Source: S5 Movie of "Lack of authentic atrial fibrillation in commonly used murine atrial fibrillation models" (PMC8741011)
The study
The authors examine several mouse models used to study atrial fibrillation, using ECG, atrial electrograms and optical mapping, to see how the heart's electrical activity behaves in each.

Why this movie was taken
It is one of the optical mapping recordings of whole isolated hearts from mice lacking the kinase LKB1 in cardiomyocytes (αMHC-Cre, LKB1 flox/flox). The heart is perfused at 37°C with the membrane-potential dye Di-4-ANEPPS, whose fluorescence changes when tissue is electrically excited. Left: greyscale view of the heart, marked dF (fluorescence change). Right: signal against time at three points joined to the heart by lines (black, red, blue), each with its own vertical scale; a vertical dashed line marks the current time. The paper gives 2000 camera frames/s for LKB1 hearts; the printed clock runs from 204.00 to 1090.50 ms, about 6 ms per movie frame. No scale bar. The label includes "10 uM B LA", not explained; whether this heart was paced is not stated.

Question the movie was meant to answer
Where and when does electrical excitation appear on this heart, and how do the signals at different places relate in time?

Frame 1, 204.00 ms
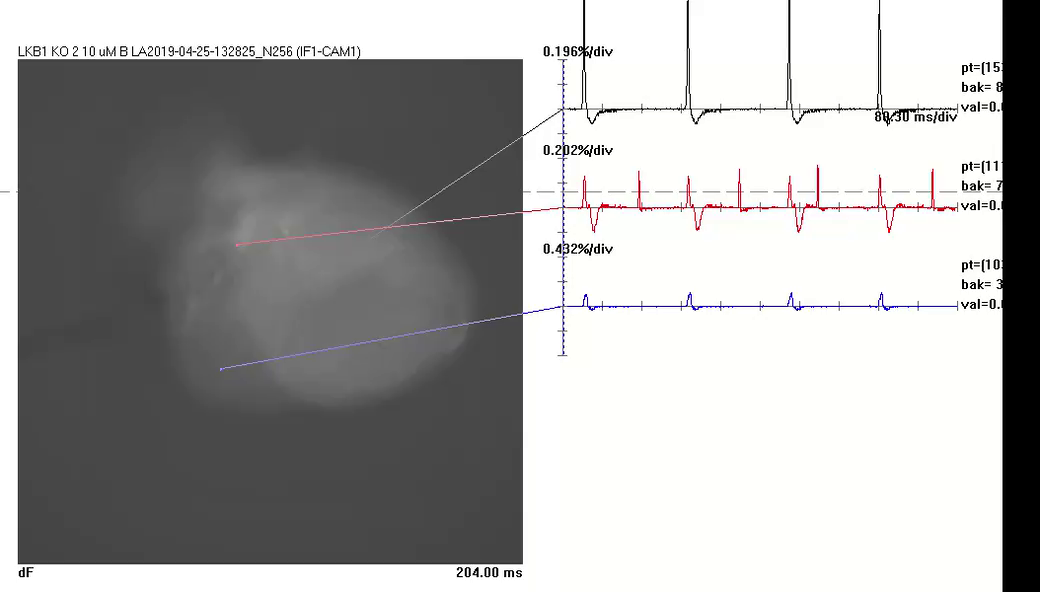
This is a whole, perfused mouse heart whose cardiomyocytes lack LKB1, a kinase that activates AMPK and related kinases. Normally the sinus node excites the atria, the AV node delays the impulse, and the conduction system then activates the ventricles almost synchronously. Di-4-ANEPPS in the membranes reports these voltage changes, so the movie tests whether that order survives.

At 204 ms the myocardium is electrically quiet: no region of the heart shows a response, and all three traces sit at baseline at the time cursor. The heart probably lies with its base toward the red and blue sites, while the black site sits on ventricular muscle.

The traces already show the whole recording. The black and blue sites share four events, roughly 205–235 ms apart, the first about 45 ms from now; blue peaks about 5 ms after black each time. The red site shares these events but adds four narrow spikes between them, so it probably picks up both ventricular and atrial tissue. If those extra spikes are atrial, they precede the next shared beat by about 110–140 ms, long beside the roughly 58 ms from atrial to ventricular peak in this study's control heart, and the third comes early. Conduction back from the ventricles or independent atrial firing remains possible. The brief spikes with later dips suggest the traces emphasise rate of change, with the dips marking repolarisation or residual motion.

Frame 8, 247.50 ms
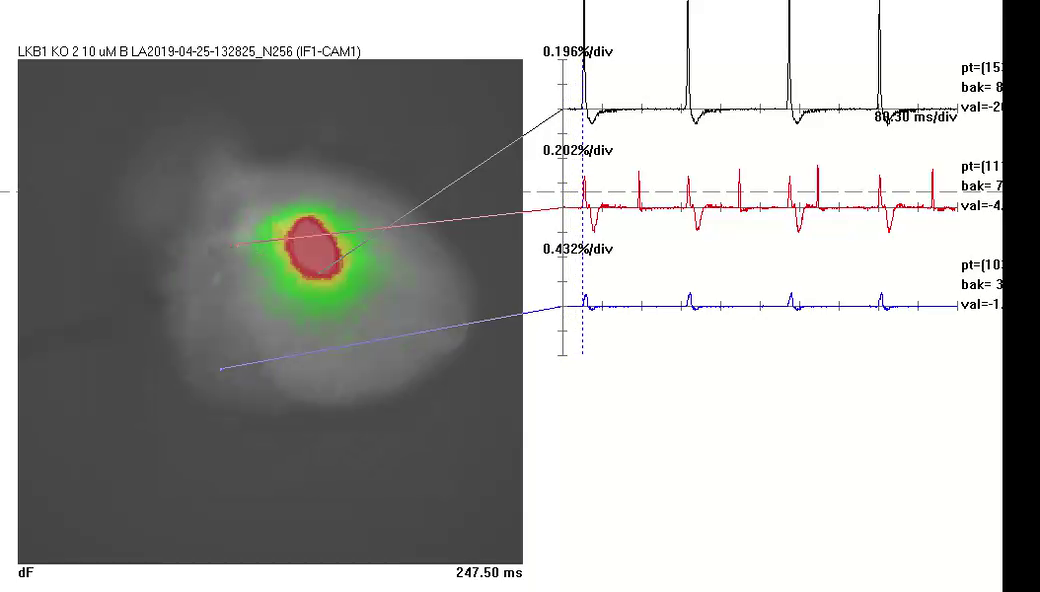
The ventricles are starting a beat from one localised region of the epicardium. The heart is still silent at 241.5 ms, but by 247.5 ms an oval patch on the ventricle's basal side responds strongly, with weaker activity around it. The black site lies inside this patch, near its apical edge. The red site, at the patch's fringe, is beginning to rise, while the apical ventricle and the region around the blue site show little response.

Cardiomyocytes in the patch are probably firing sodium-current upstrokes and depolarising neighbours through gap junctions. The weak rim may mix early activation with scattered light. The source could be Purkinje breakthrough of a conducted impulse, an ectopic or escape focus, or pacing.

No atrial response appears in the preceding 43 ms. That argues against a normal short AV delay, but a 110–140 ms delay would put the atrial event before the recording begins.

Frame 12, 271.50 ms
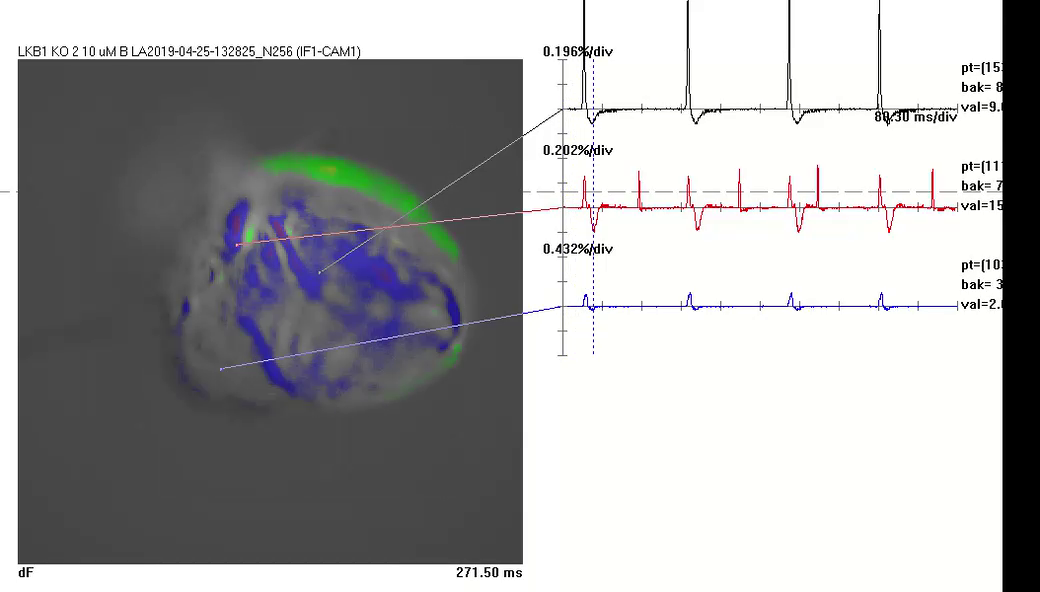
The ventricles complete one activation by passing the impulse outward from the basal patch, then begin recovering. By 253.5 ms a strong response curves around the starting patch and reaches the apical side, while the patch itself has already weakened. That hollow centre supports the idea that the signal emphasises the upstroke: the first cells have finished depolarising as their neighbours fire. By 259.5 ms only the far lower-apical margin still responds, so this surface takes at least 12 ms, and less than about 24 ms, to activate.

This outward spread from a single origin fits gap-junction conduction from an ectopic or paced focus better than near-synchronous Purkinje activation, though one local breakthrough remains possible. The atria show no clear separate wave.

From 259.5 to 271.5 ms a signal of opposite sign spreads across the ventricles, and the black and red traces dip, probably as early repolarisation returns the membrane voltage. Contraction is likely mixed in: the streaks, and a rim of excitation-like sign along the early-firing outline, look like tissue movement, not a second wave. So may a compact opposite-sign oval beyond the red site, about 15 ms after the beat's peak and gone one view later.

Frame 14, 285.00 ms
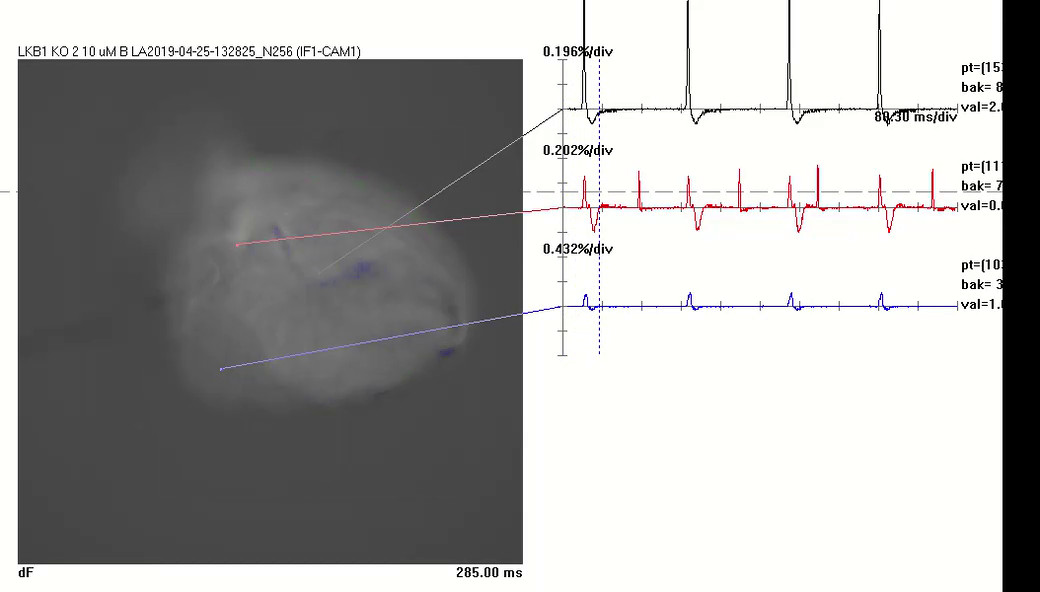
The ventricles finish the fast, visible part of their recovery and fall nearly silent, about 37 ms after the beat began. The opposite-sign signal, widespread at 271.5 ms, breaks into bands and patches by 279 ms. By 285 ms only faint remnants persist near the base, just apical to the black site, and at the apex. The red trace has returned to baseline, while the black trace still has a small tail.

This timing suits mouse ventricle, where strong potassium currents keep action potentials short. If the signal emphasises rate of change, however, silence means that voltage is now changing slowly, not that every cell is fully repolarised.

The recovery does not sweep across the ventricles as an ordered wave. Its last traces follow folds and edges, and the excitation-like rim along the outline fades with them, strengthening the case that contraction contributes and is now slowing. Neither re-excitation nor an atrial response appears; the next narrow red-site spike is still about 90 ms away.

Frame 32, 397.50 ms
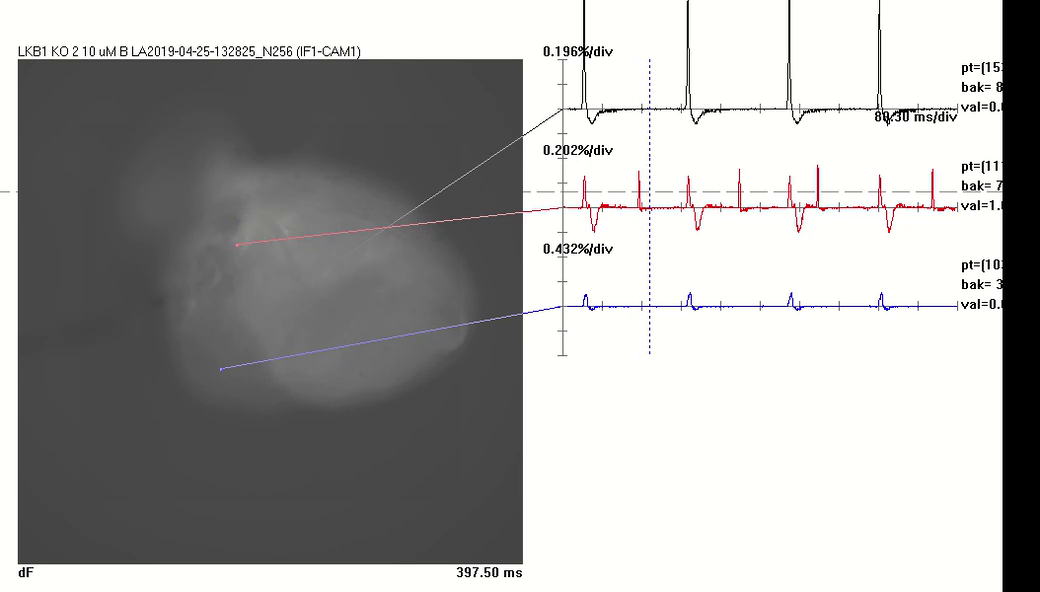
The ventricles relax and then rest, and a small cluster of cells at the base fires on its own. A narrow opposite-sign band along one ventricular edge at 303 and 322.5 ms is gone by 340.5 ms. Its place at the heart's outline suggests wall movement during relaxation, not a wave.

At 372 ms a compact patch beside the red site responds strongly, covering only about 2% of the visible heart. The red trace spikes at about 375 ms as the excitation reaches that site, and by 378 ms the tissue is silent again, with a faint opposite-sign trace where it fired. Nothing crosses to the ventricles or to the lobe carrying the blue site. A real focal discharge in atrial tissue that fails to recruit its surroundings is the likeliest reading: the deep dip that follows shared beats is missing, as expected without ventricular contraction. Poor coupling or low sodium-channel availability around the focus could hold it in.

By 397.5 ms the ventricles have still not responded. The next shared beat comes about 110 ms after the spike, nearly twice the atrial-to-ventricular interval of this study's control heart. Slow AV conduction from the focus and an independent ventricular rhythm both remain possible.

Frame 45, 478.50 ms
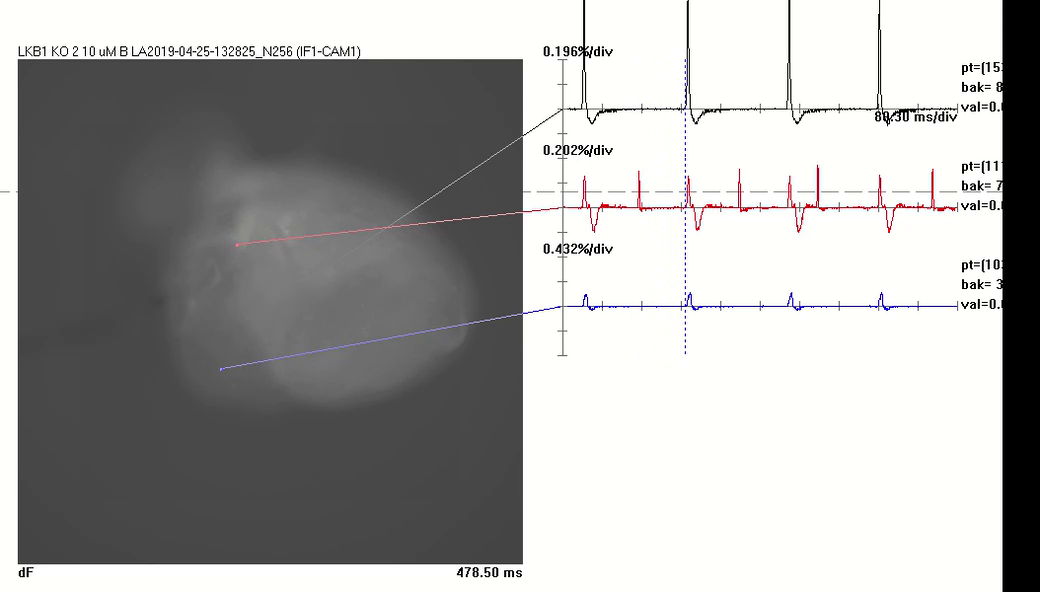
The whole heart stays electrically quiet for this 81 ms, and at 478.5 ms the ventricles are on the verge of their second beat. No region responds and all three sites stay near baseline, with the time cursor now just ahead of the next shared upstroke. The ventricular cycle is therefore about 235 ms (roughly 255 beats/min), slow for an isolated mouse heart at 37°C.

The red site stays flat after its lone spike, so the tissue there fires once and rests. Continuous fibrillation at that site is unlikely in this window, although weak activity elsewhere in the atria could be missed.

If the spike is atrial, its impulse may be crawling through the AV node and His bundle, where calcium-current upstrokes and sparse coupling slow nodal conduction; these deep, small structures would not show on this surface view. Silence cannot separate that from an independent ventricular pacemaker depolarising slowly toward threshold, or from pacing. Whether the next beat starts at the same basal patch will show if its source or exit point is stable.

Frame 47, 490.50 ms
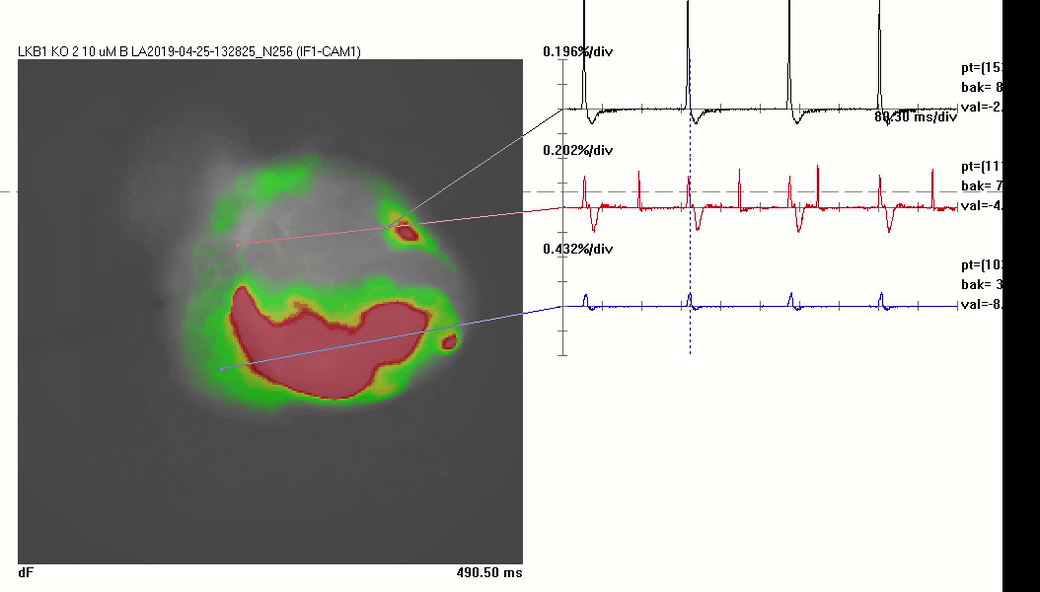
The ventricles fire their second beat from the same side as the first, which points to a stable source or exit point. At 484.5 ms a strong response covers the basal patch containing the black site, with a tongue toward the apex and the red site at its edge. By 490.5 ms most of that region has fallen silent and the response occupies the opposite side of the ventricles, reaching the blue site at its fringe. Between these two views the late part of the wave therefore crosses from one side to the other.

Cells that have finished their sodium-current upstroke are probably exciting unfired neighbours through gap junctions. This sequence suits pacing, an ectopic focus, or conduction down mainly one bundle branch; a repeatable exit cannot separate them. The small marginal islands may be late-firing muscle or edge movement.

The beat follows the red-site spike by about 110 ms, again with no fresh atrial wave visible.

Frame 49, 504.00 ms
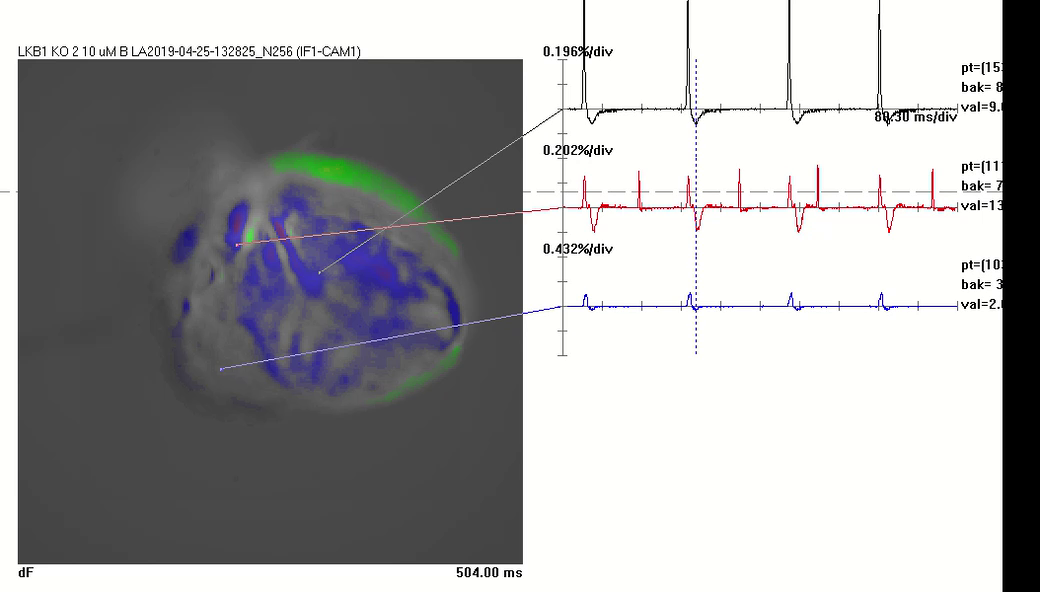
The ventricles finish activating and turn to recovery, with contraction probably joining in. By 496.5 ms the side that was firing strongly at 490.5 ms has stopped, and a faint opposite-sign signal covers both the early- and late-fired sides. Its smoothness fits voltage beginning to fall, probably as the fast transient outward potassium current starts repolarisation; such early repolarisation is well known in mouse ventricle.

By 504 ms the signal has broken into streaks and folds, while a same-sign-as-excitation rim has grown along the ventricular outline. This rim is unlikely to be a new wave: it follows the edge and resembles the pattern after the first beat, as expected if the shortening wall moves. Next to the red site, opposite signs lie side by side, a typical motion signature, so that site's deep dip is probably mainly contraction rather than repolarisation. The compact opposite-sign oval beyond the red site, faint at 496.5 ms and clear at 504 ms, also returns as after the first beat, which suits tissue tugged by the ventricles.

The pattern repeats beat to beat, with no re-entry visible. No separate atrial wave appears, though contraction could mask a weak one.

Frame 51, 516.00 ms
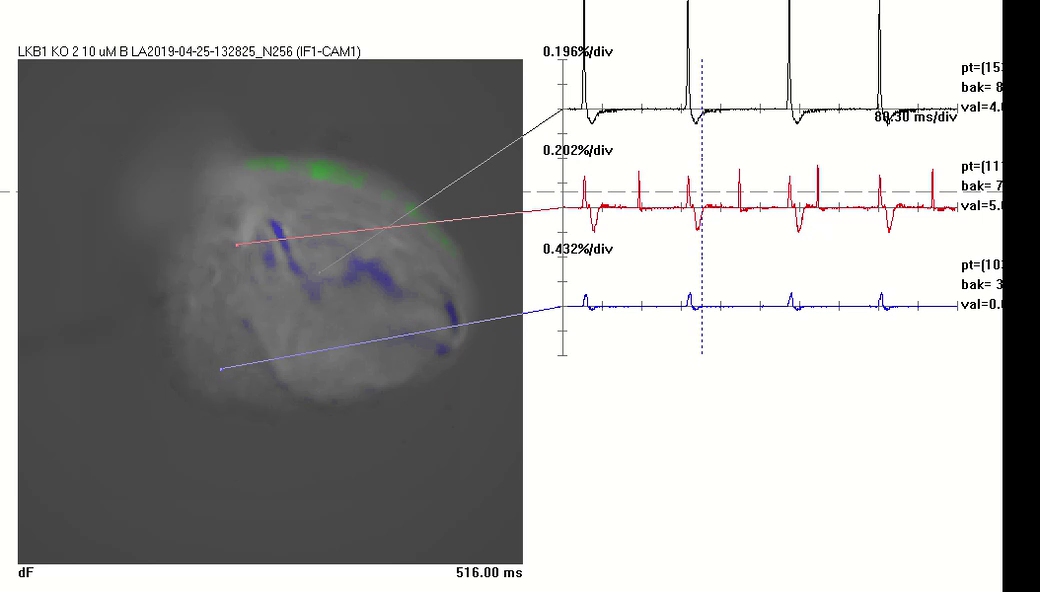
The ventricles leave their fast phase of recovery, about 35 ms after this beat began, and follow nearly the same timetable as after the first. The diffuse opposite-sign signal thins first: by 510 ms it has left much of the ventricular surface and concentrates along folds, the apical edge and a curved boundary near the blue site. By 516 ms only a basal fold, a band apical to the black site and the apex remain, and the rim along the outline is shrinking.

This order suggests two overlapping processes: a brief fall in voltage, probably early repolarisation by potassium currents, and wall shortening that lingers where tissue contrast is sharp. The red site's dip bottoms slightly after the black site's, which also fits movement there.

The curved boundary is probably a groove, possibly atrioventricular. The blue site may therefore lie on an atrium and receive scattered ventricular signal, so its shared beats alone do not prove that local tissue fires. No re-excitation or atrial wave appears.

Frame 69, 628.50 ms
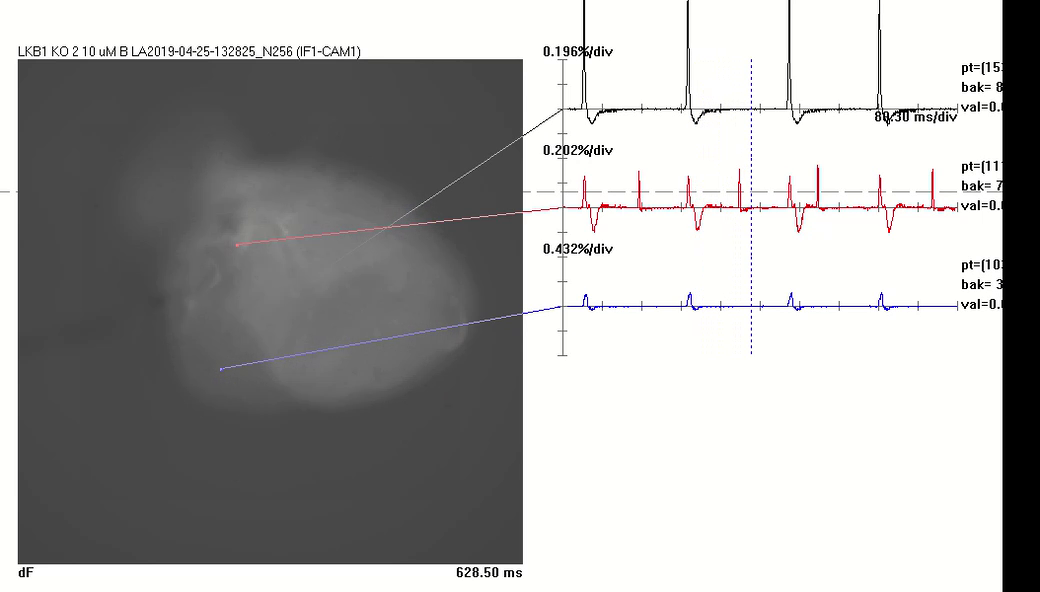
The ventricles relax and rest, and the focus at the base fires a second time, now with a visible path. The ventricular margin that carried an excitation-like rim at 516 ms shows the opposite sign by 534 ms, strongest at 553.5 ms and gone by 571.5 ms. This reversal along the outline, about 50–70 ms into the beat as before, fits the wall returning during relaxation.

At 597 ms a tiny spot lights up where the patch of 372 ms lay. By 603 ms that spot is quiet and excitation lies at the red site and just beyond it, away from the ventricles; by 609 ms it is over. The impulse thus starts in the same place, creeps a distance of only about an eighth of the heart's length, and dies within 12 ms. The red trace spikes as it passes, without the deep dip of a shared beat, while black and blue stay flat.

A healthy atrium relays such an impulse: in this study's control heart a wave sweeps a broad atrial surface before the ventricles fire. The silent lobe under the blue site may therefore be atrial muscle that is not activated. The spike comes roughly 227 ms after the first, close to the ventricular cycle, and precedes the next shared beat by about 112 ms. This repeated timing fits slow one-to-one AV conduction, but similar independent rates remain possible.

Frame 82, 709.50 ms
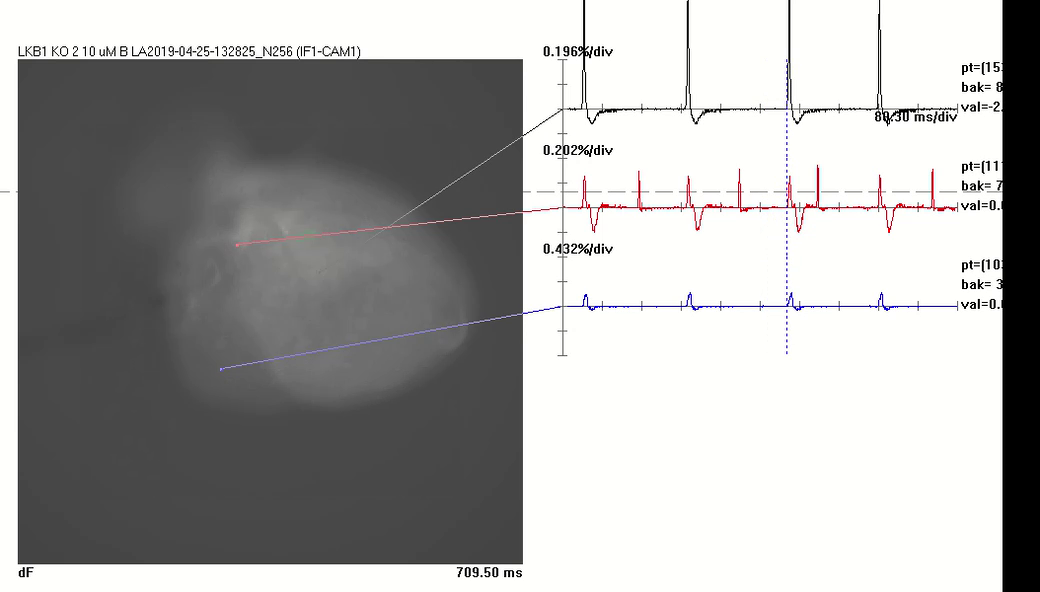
The ventricles stay electrically quiet through 697.5 ms, then start their third beat. By 709.5 ms a faint response lies over basal muscle between the red and black sites, extending weakly toward the middle of the ventricles, while the cursor sits on the foot of the black upstroke. Probably only the first cells are firing here, or scattered light is reporting deeper ones. The response is weak, but its centre almost coincides with the patch that began the first beat, so the ventricles again seem to be entered at the same point.

This beat begins about 108 ms after the second red-site spike, close to the previous delay. The two spikes are about 227 ms apart, and so are the beats that follow them. That match fits slow AV conduction of atrial impulses, but two steady pacemakers with similar rates would look the same. The early third spike is a stronger test: a ventricle that depends on the atria should tend to respond early too.

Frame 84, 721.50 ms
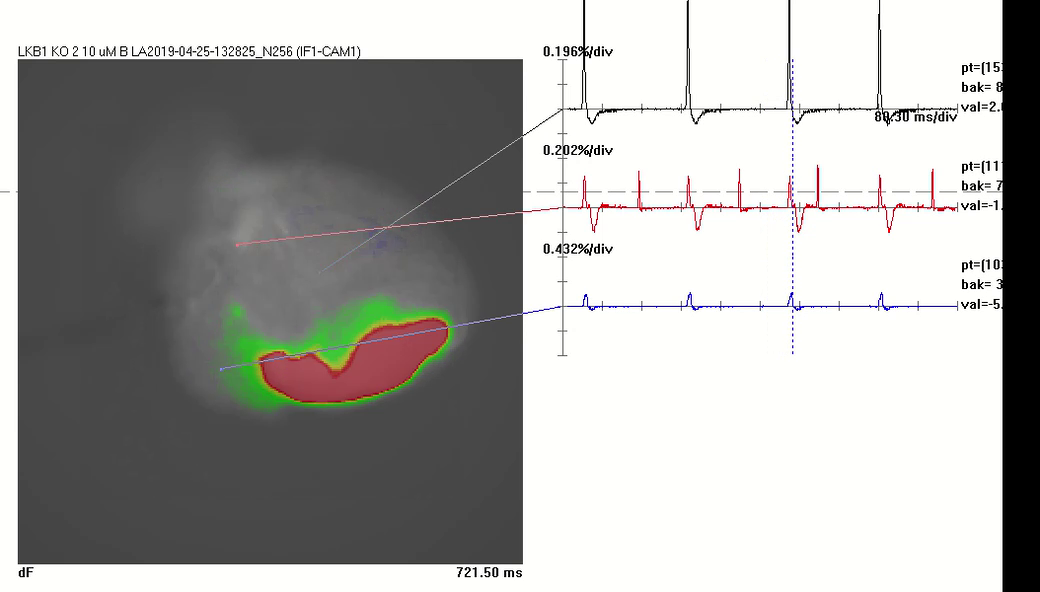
The ventricles fire their third beat along the same path as the second, so the source or exit point is stable. By 715.5 ms strong excitation covers the red- and black-site side from near the base almost to the apex, with a weaker response across to the blue-site side. By 721.5 ms the first territory is silent and the opposite side fires strongly. A notch in this late territory matches a bulge in the earlier front, showing one continuous wave rather than two separate foci.

From the first faint response at 709.5 ms to this late territory takes about 12 ms, as expected if sodium-current upstrokes recruit muscle cell to cell after one-sided bundle-branch input, an ectopic focus or pacing. Reduced expression of the sodium-channel gene Scn5a, reported in mice with cardiac LKB1 deletion (PMC9089788), could slow it, but this movie cannot test that.

A faint opposite-sign patch near the black site probably marks early repolarisation. No separate atrial wave appears.

